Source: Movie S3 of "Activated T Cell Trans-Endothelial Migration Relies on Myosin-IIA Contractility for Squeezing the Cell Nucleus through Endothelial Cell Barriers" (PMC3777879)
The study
The authors delete the motor protein myosin-IIA (MyoIIA) from activated mouse T cells, using a Cre-GFP retrovirus on MyoIIA flox/flox cells, and test how the cells cross layers of endothelial cells and enter tissues.

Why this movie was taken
It follows one MyoIIA knockout T cell on a monolayer of bEnd.3 mouse brain endothelial cells in a flow chamber, under physiological shear flow (2 dyne/cm2); a companion movie shows a control T cell. Left panel: phase contrast. Right panel: the fluorescent T cell dye (red, fills the cell and shows its shape) overlaid on phase contrast. The white arrow in the left panel points to the T cell body. In this assay a T cell above the monolayer has a white phase contrast ring; losing the ring and darkening stepwise is scored as crossing. One frame every 15 s; the printed clock (min:sec) runs from 00:00 to 28:45. No scale is given.

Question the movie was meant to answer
How does an activated T cell without MyoIIA behave on the endothelial layer under flow, and where does its body lie relative to that layer over time?

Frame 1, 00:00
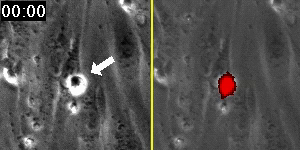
An activated T cell lacking MyoIIA sits on top of a brain endothelial monolayer, held there against 2 dyne/cm2 of flow. The bEnd.3 cells form the barrier, their elongated bodies packed side by side with pale ridges that probably mark thick margins or junctions. From other work, chemokine signals switch T cell integrins such as LFA-1 to high affinity. The integrins grip endothelial ICAM-1, and the T cell spreads, polarizes and crawls to a permissive site. Actin polymerization pushes protrusions through a gap, and the body and stiff nucleus must then follow. MyoIIA contracts actin filaments, which can squeeze the rear forward and release its adhesions. The experiment asks which of these steps fail without it: holding on, crawling, probing or bringing the body through.

At 00:00 the cell body is clearly above the endothelium, because it has a thick, complete white phase ring around a dark centre. The dye fills a compact, slightly elongated body with only a short point at one end, so the cell has not visibly spread or formed a long leading edge or tail. It has probably arrested only recently. A single frame cannot show whether it is firmly attached, or whether fine protrusions already reach beneath it.

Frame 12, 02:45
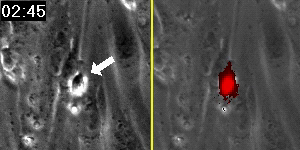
The knockout T cell has stayed firmly attached and begun to spread. Its body barely moves against the flow, so adhesion survives without MyoIIA, at least over these minutes. From about 01:00 the dye shows a thin process reaching from one end toward a pale endothelial ridge. It changes shape from frame to frame but keeps its direction, while shorter extensions come and go at the opposite end. Actin polymerization probably drives this probing, since pushing a membrane forward does not require MyoIIA.

The body itself has probably flattened or begun to sink in: its dark centre lengthens and its white ring thins, opening by 02:45 on the side of the process. The phase-dark area there could be a thin protrusion entering a gap, or simply one spreading over the surface. Most of the ring remains, so the bulk of the cell is still above the endothelium, and a stepwise crossing cannot yet be scored.

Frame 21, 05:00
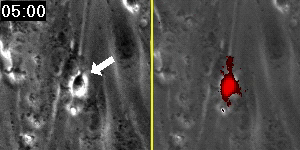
The knockout T cell is extending its leading process while its body stays behind, so protrusion and body movement have come apart. The process is short and patchy at 03:00. From about 04:00 it lengthens along the same direction, and by 05:00 it is a narrow dye-filled stalk with a slightly wider end. Smaller extensions on the opposite side of the body change within a frame or two. Actin assembly can probably push out all of these, but so far nothing pulls the body after them.

The stalk runs along a pale endothelial line, probably a cell margin, and the line dims as the dye advances over it and is lost there by 05:00. The T cell is therefore altering or covering this margin. The stalk has no white ring, so it is thin. It may have slipped beneath the endothelium through the margin, but a flat process on top could hide the line too. The body still holds most of its ring, with a gap toward the process, and shows no further stepwise darkening, so it remains above the monolayer. A 2-minute lag is too short to call a MyoIIA defect, because the body may simply not have started to follow.

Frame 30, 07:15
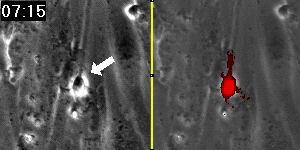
The knockout T cell keeps probing without moving: its processes grow and shrink while the body stays where it was at 05:00. The main stalk holds its direction throughout and changes little until about 06:30, then gains roughly a third in length by 07:15. A second process grows out sideways from the body, reaches farthest with a widened end around 06:30, then thins to a broken trail, while the short rear extensions shrink. Actin turnover probably drives these changes. Thin processes sit near the dye's display cutoff, so gaps in the signal need not be breaks.

The stalk's steadiness, compared with its short-lived neighbours, suggests that it is anchored or confined, perhaps in a gap beneath the endothelial margin it follows; the pale line there stays lost, though the images cannot show the stalk's depth. The body keeps its white ring, still weakest toward the stalk, so it remains above the endothelium. The lag since the stalk lengthened is now over 3 minutes, which fits weak contraction at the rear but does not prove it.

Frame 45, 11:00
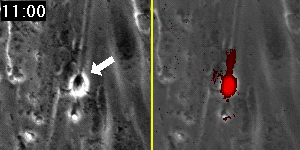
The knockout T cell now puts more of its volume into one leading process, yet its body still does not follow. The stalk, narrow and patchy until about 08:30, fills into a broad, continuous column by 09:45, while its tip advances little. The sideways process shrinks and is gone by 10:30, and a patchy extension grows on the opposite flank. Cytoplasm probably flows into a stalk kept open by actin, and its sides may meet less resistance than its tip. Dye specks scattered over the monolayer at 11:00 suggest a more sensitive display, which could exaggerate the widening but not explain the lost process.

The body keeps a thick white ring with a small gap where the stalk leaves it, much as at 07:15, so it has not sunk and remains above the endothelium. The stalk, without a ring, may lie beneath it. The stalk lengthened about seven minutes ago. In the companion movie a control cell loses its ring between about 03:00 and 05:00 and is marked as crossed by 05:15, so the delay is long beside that one cell. It fits weak rear contraction, or a gap too tight for the nucleus.

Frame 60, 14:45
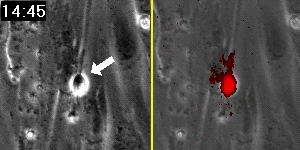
The knockout T cell is redistributing its thin leading region, not moving its body into it. The stalk keeps its column shape at 11:30, then tapers, and by 13:00 is shorter and joined to the flank extension around a gap. They form a broad, wedge-like sheet at 13:30, which by 14:45 has become a forked, patchy process with a separate flank lobe. Actin probably keeps assembling and disassembling along this edge, so membrane is pushed out in new directions without net advance.

The sideways spread weakens the earlier idea that the stalk is held in a narrow channel. A sheet without a white ring could lie flat beneath the endothelium, joined to the body through a small opening, or on top.

The body stays in place. Its ring is thick except for a persistent small gap at the root of the stalk, where the dark centre tapers toward the process, so the bulk is still above the endothelium. Over 10 minutes after the stalk lengthened, probing continues without body transfer, consistent with failed rear contraction or a blocked nucleus.

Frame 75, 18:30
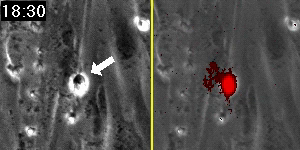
The knockout T cell abandons its original leading direction and puts its thin processes out on the flank instead. The stalk narrows to a thread by 16:00, is a short remnant at 16:30 and is gone by 17:15. Meanwhile the flank lobe reaches farther from the body and becomes a patchy arch by 18:30. The stalk was therefore not permanently anchored, as I suggested at 07:15. Withdrawal without MyoIIA is plausible, since actin disassembly and membrane tension can probably pull in a thin process. The pale endothelial line lost under the stalk returns between about 16:00 and 17:00, so the change at that margin was local and reversible.

The lobe has no white ring, so it could be spreading beneath the endothelium or flat on top. A short, pointed rear extension also persists, perhaps a remaining adhesion.

The body does not follow the new direction either. The gap in its ring shrinks once the stalk has gone and is nearly closed by 18:30, so it probably marked the stalk's root rather than a body starting to sink. The dark centre shrinks slightly as well, the reverse of stepwise darkening, although a focus shift could contribute. The body remains above the monolayer: the cell can still choose a new direction to probe, but does not move its bulk there.

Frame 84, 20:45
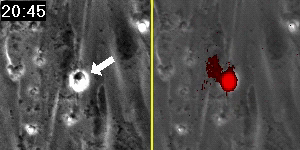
The knockout T cell draws in its rear and rounds up, while its flank process gathers into one broader, more continuous lobe. The pointed rear extension shortens from about 19:00 and is almost gone by 20:00, so the adhesion I suggested there at 18:30, if it existed, has let go. The patchy arch loses much of its side branch and fills in next to the body by 20:45, perhaps because actin growth and cytoplasm become concentrated in one direction. A small extension also reappears on the original leading side from about 19:30.

The body now starts to creep: from about 19:00 its centre moves by roughly an eighth of its length along the old stalk direction. Its front edge advances as its rear is drawn in, while the adjoining endothelium on the stalk side stays put. Some forward movement and rear withdrawal are therefore possible without MyoIIA, probably through membrane tension or residual contractility, but the body moves no nearer the flank and its bulk does not enter the lobe. The thick white ring, now closed all round, keeps the body above the endothelium. The lobe, without a ring, could be beneath the endothelium or flat on top.

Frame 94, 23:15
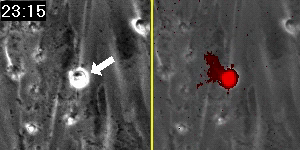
The knockout T cell's body finishes rounding up and creeps on a little while its flank lobe takes more cytoplasm, so body and protrusion remain uncoupled. The dye outline, already much rounder by 20:45, becomes nearly circular by 23:15, as the small extension on the original leading side shrinks to a stub. Without sustained spreading there, membrane tension and any remaining cortical contractility probably pull the body toward a sphere. Its centre shifts by about another eighth of a body length along the old stalk direction, with both front and rear edges moving. This is slow crawling or rolling over the surface, not entry into the lobe.

The lobe thins and looks forked around 22:00 to 22:30, then fills in again next to the body by 23:15. Its dye rises by roughly a third over the interval, though it gains little reach. Actin turnover probably maintains it, although part of this patchiness is dye near the display cutoff.

The white ring stays thick and closed and the dark centre shrinks further, so the body is still above the endothelium. The lobe could lie beneath the endothelium or flat on top. The cell still resists flow, so the lobe may help hold it, though contacts under the body could do the same.

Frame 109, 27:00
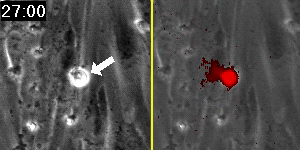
The knockout T cell reshapes its flank lobe again without moving its body into it. Between 24:00 and 25:00 the outer lobe opens into a curved loop around a gap. Its far arm then shrinks to a faint patch by 25:45 and mostly fades by 26:30. By 27:00 the dye is concentrated in a broader base beside the body with two short, ragged branches, so the lobe points more sideways but reaches no farther. Actin probably disassembles in the outer arm while new growth widens the base. The gap may be an obstacle or simply membrane too thin to show dye. The stub on the original leading side is also gone by about 26:30.

The body stays round and in place. Its centre turns from a small dark spot into a wider, greyer area, which could reflect slight flattening or a focus shift, but the white ring remains closed. The body is therefore still above the endothelium, over 20 minutes after the first long protrusion, and still held against flow. The lobe's depth remains unresolved.

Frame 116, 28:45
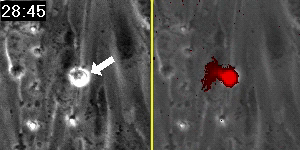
The knockout T cell ends the movie as it has been for most of it, with an active thin protrusion and a body that has not followed. One branch of the flank lobe breaks into faint patches at 27:15 and largely fades by 27:30, then regrows from 28:00. The other lengthens, so by 28:45 the lobe is a continuous two-armed band lying across a short neck to the body. Actin probably still assembles along the lobe's edge, redirecting membrane with little net gain in reach. The neck could mark a small opening in the endothelium, with the band spread beneath it, but the images cannot exclude a sheet on top.

From about 28:15 the dye-rich body draws out slightly toward the neck, so some cytoplasm may be entering it. The change is small and lasts only the final three frames, too little to call the start of transfer. The body keeps its closed white ring, without stepwise darkening, so it remains above the endothelium at 28:45 and still resists flow. Adhesion and probing therefore persist without MyoIIA, while body transfer is not seen. Failed rear contraction, including failure to push the nucleus through, is a good candidate, but one cell cannot prove it.

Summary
An activated T cell crosses endothelium by gripping it through integrins, pushing actin-driven protrusions through a gap, then bringing its body and stiff nucleus after them. From other work, MyoIIA-deficient or inhibited T cells cross endothelium and small pores poorly [PMC4136924]. This knockout T cell starts as a compact body on the monolayer (00:00). It extends a thin process from about 01:00, which is a narrow stalk by 05:00 and a broad column by 09:45. The stalk follows a pale endothelial line, probably a cell margin, which is lost beneath it and returns when it leaves (about 16:00 to 17:00). The stalk joins a flank extension as a sheet at 13:30, shrinks and is gone by 17:15, while a flank lobe takes over. The lobe forks, loops and regrows, ending as a two-armed band joined to the body by a short neck (28:45). Actin turnover probably drives this remodelling. The body stays put until about 19:00. It then draws in its rear, rounds up and creeps about a third of its length along the old stalk direction, but not into the lobe. It resists flow throughout, so adhesion and probing persist while body transfer is not seen.

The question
The movie answers partly. Its clear part is the body: the knockout T cell stays attached, keeps sending out and withdrawing processes, and leaves its body above the endothelium for all 28:45. The white ring has a gap at the stalk's root from about 02:00, nearly closed by 18:30 after the stalk has gone and closed by 20:45, without lasting stepwise darkening. The companion control cell loses its ring and is marked as crossed by 05:15. In the study's mixed field at 20 min, the yellow arrows, mostly on cells without a ring, mark about 3 of 12 knockout and 7 of 12 control cells by my count, the same direction as this movie. The processes have no ring and may lie beneath the endothelium, which would make this an incomplete crossing, but phase contrast cannot exclude thin sheets on top. Nor does this cell show which step needs MyoIIA, or whether crossing would come later.

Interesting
1. The cell abandons its stalk and commits to a flank lobe (13:00 to 18:30), and the endothelial line under the stalk recovers. It may be testing several exit routes, or exploring through one opening; I am confident of the switch and the recovery, not the cause. Imaging labelled endothelial junctions and T cell membrane in 3D would separate these.

2. The body rounds up while the lobe persists (19:00 to 28:45). Rounding is not itself the defect: in another movie of the study, a control cell also holds a round body beside a thin process for several minutes. MyoIIA then gathers into a bright spot at its rear, and by 08:00 the body has spread into the former process. The knockout cell may stall at this stage because it cannot make that contraction, or because its nucleus is stuck at a narrow neck. The comparison is by eye and the mechanism a guess. A nuclear dye and re-expression of normal or motor-dead MyoIIA would test it.

3. The nearly round body stays attached under flow and creeps only slowly, so the lobe may anchor it. My confidence is low, because contacts under the body could suffice. Raising shear, cutting the lobe with a laser or blocking LFA-1 after the lobe forms, with 3D imaging of contacts, would show what holds the cell.

